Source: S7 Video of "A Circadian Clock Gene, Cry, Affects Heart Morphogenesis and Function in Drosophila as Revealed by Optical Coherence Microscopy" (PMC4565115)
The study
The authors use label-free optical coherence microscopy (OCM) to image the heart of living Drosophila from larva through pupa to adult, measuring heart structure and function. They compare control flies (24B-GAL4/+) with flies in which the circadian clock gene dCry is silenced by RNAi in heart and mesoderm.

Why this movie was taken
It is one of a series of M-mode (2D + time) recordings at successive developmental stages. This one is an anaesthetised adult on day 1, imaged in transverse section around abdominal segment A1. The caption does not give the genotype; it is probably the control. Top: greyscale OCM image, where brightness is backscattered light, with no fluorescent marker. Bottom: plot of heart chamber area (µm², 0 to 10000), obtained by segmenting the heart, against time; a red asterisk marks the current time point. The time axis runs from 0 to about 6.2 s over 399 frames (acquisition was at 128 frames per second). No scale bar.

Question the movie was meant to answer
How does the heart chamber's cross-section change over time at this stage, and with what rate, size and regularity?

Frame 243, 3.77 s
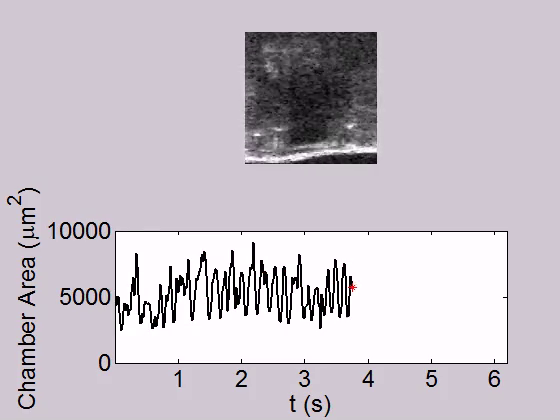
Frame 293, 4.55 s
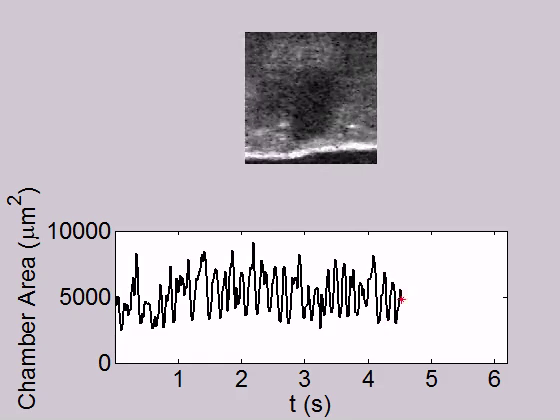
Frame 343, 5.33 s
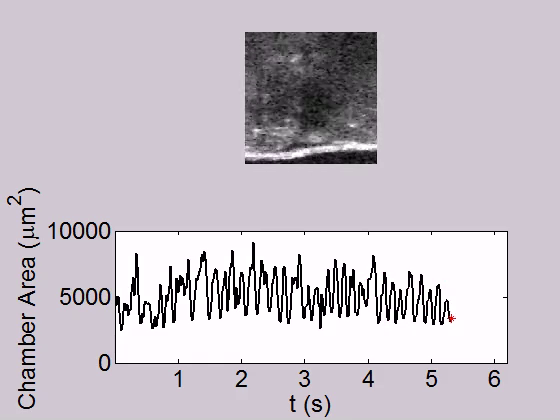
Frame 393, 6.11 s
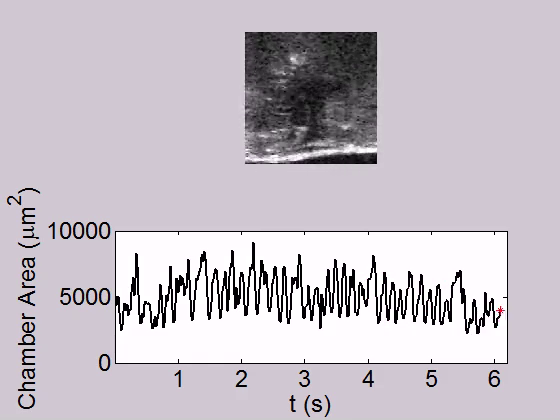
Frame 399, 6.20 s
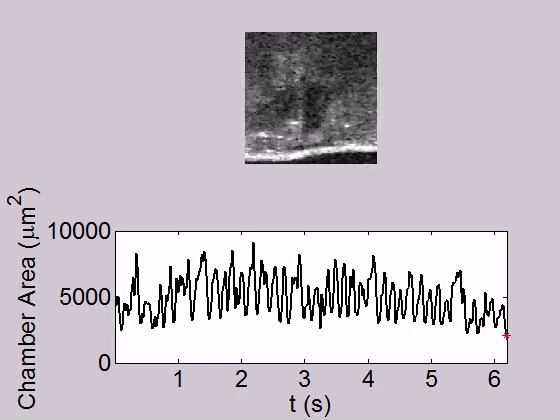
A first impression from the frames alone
Filling runs down beat by beat while emptying stays constant, and one long cycle restores it. Frames: from about 4.2 s the trace troughs stay near 2,900-3,400 µm². The crests fall from about 6,900 to 5,600, recover briefly near 4.67 s, then fall to about 4,750 by 5.3 s. The next cycle lasts about twice the usual time, and the lumen reopens to about 7,000 µm² almost to the cuticle. Knowledge: this tube fills by muscle relaxation, elastic recoil and hemolymph inflow through the ostia. Inference: the failing step is refilling rather than shortening, and it builds up over several beats before a pause resets it. Incomplete calcium removal or relaxation, or depletion of hemolymph at the inlet, would each do this. Cycle length alone is a poor explanation, because the equally fast run after 3.3 s filled to over 7,000 µm². The background does not predict memory across beats in filling.

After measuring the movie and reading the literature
Shorter beats mostly fill the fly heart less
In one young fly, an apparent beat-by-beat loss of heart filling over ten beats is explained better by how soon each beat followed the last, plus a slow drift, than by fatigue that a pause resets, although a weak fatigue cannot be ruled out.

No second adult, second plane, pacing or calcium record exists, so cause is untested and everything below is one fly for six seconds.

The adult fly heart refills as its muscle relaxes and hemolymph enters. The first reader saw crests of lumen area fall beat by beat from 4.2 s while troughs held, then one long cycle restore filling, and proposed that refilling fails cumulatively until a pause resets it.

The numbers are real. I read the plotted area in every frame and timed contractions separately from image brightness. Ten crests run 8196, 6892, 6133, 5599, 6950, 6734, 5569, 5989, 4783, 7048 µm², and the raw images show the same openings.

The build-up is not supported. Over these ten beats the crest follows the time since the last contraction (rho 0.92; 0.86 for the eight ordinary beats, where beat order gives -0.62, p=0.10). Crest and interval change together in 8 of 9 steps, or 7 of 9 with a second timing. The puzzling recovery at 4.67 s is two longer cycles. Aligned curves show short beats turning down while the long beat is still rising.

Interval alone is not enough, as the first reader said. Across 3.3-5.65 s its relation to crest is not significant by brightness timing (rho 0.41, n=15), and over the whole movie it is weak: 0.39, or 0.25 not significant. Equally short beats shrink with time (rho -0.80, n=13). Beats since the last long cycle also predicts crest if time is left out (partial -0.64, p=0.014). With time included, no model gives a significant negative run-down, in either timing and at any of four interval caps. A loss of 250 µm² per beat would have been seen about 92% of the time, but one of 100 only 30%, and some intervals reach -266. Weak fatigue therefore stays possible. The reset is inconclusive: the crest after a long cycle beat the one before in 4 of 7 cases, with unmatched intervals.

None of five other movies shows the run-down and reset; the interval relation is significant in one of five, PD3. The drift may be biological or come from plane, posture or segmentation.

The paper reports means and rates, not this relation. The nearest opened fly paper, PMC5362267, measures diastolic interval and diameter by age. Less filling after shorter diastole is ordinary heart physiology; what remains is a small example, so I score it low.

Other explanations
1. Cumulative loss of relaxation or calcium removal, reset by a pause: about 10%. For: partial -0.64, p=0.014, in 3.3-5.65 s without time; slope estimates are negative at the tighter caps. Against: no significant negative slope once time is included, at any of four caps in either timing; the next crest after the long cycle is only 4835. Calcium and relaxation are untested. 
2. Hemolymph depletion over seconds, as a contributor to the drift: about 15%. For: late crests are small. Against: no inflow, second plane or body volume measured. 
3. Segmentation, sampling or plane drift, as a contributor: about 25%. For: blurred walls, magic-wand area; the movie has 399 frames in 6.2 s, half the 128 Hz rate, so crests are sampled every 15.6 ms and intervals of 0.12-0.17 s are only 8-11 frames. Against for the interval effect: lower-lumen brightness follows interval without the authors' segmentation (rho -0.94, n=10). 
4. Change of beat mode after 5.5 s (ectopy or heartbeat reversal): about 15% for the final disordered stretch; one plane cannot show direction. 
Figures 2-4 concern contributors and can overlap with the main explanation.

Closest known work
Nearest opened: PMC5362267 (keyword passages), intact-fly heart imaging that measures diastolic interval and end-diastolic diameter and finds age-related relaxation defects with preserved contraction. Same: separates filling from shortening. Differs: by age and animal; no beat-by-beat interval-filling relation in passages read. 
PMC7324573 (passages): optogenetic pacing with OCM in flies, fast and slow; no end-diastolic area against interval in passages read. 
PMC10710430 (passages): OCM area traces including arrhythmic beats; warns about image artefacts; no interval-filling result in passages read. 
PMC4513019 and PMC2365937 (abstract openings only, not opened): mammalian filling and filling time at different heart rates. 
Less filling after shorter diastole is established physiology. Left as new: only a ten-beat example in one fly. Title-and-abstract searches of open papers cannot show that a fly report is absent.

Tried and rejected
First asterisk readout was contaminated and compressed; replaced in a check. 
Two arguments from my first draft are withdrawn after a check. (a) The crest of 5237 after the long cycle was the falling edge of the long beat; corrected to 4835. The 0.28 s interval after it is split by an area trough at about 5.92 s and may hide a beat, so it is not used as proof that reset fails. (b) The long beat's early filling was not special: at 90 ms it ranks 2nd of 10 in area but 5th of 10 in brightness, so it does not show that filling rose before the pause. 
The interval cap was chosen after seeing the data; caps of 0.17, 0.19, 0.22 and none were then run. Uncapped, area-timed, the run-down slope is significantly positive (+238, CI 49 to 427), an artefact of forcing a straight line through the plateau (inference). 
Cuticle motion was small on the plot but not quantified.

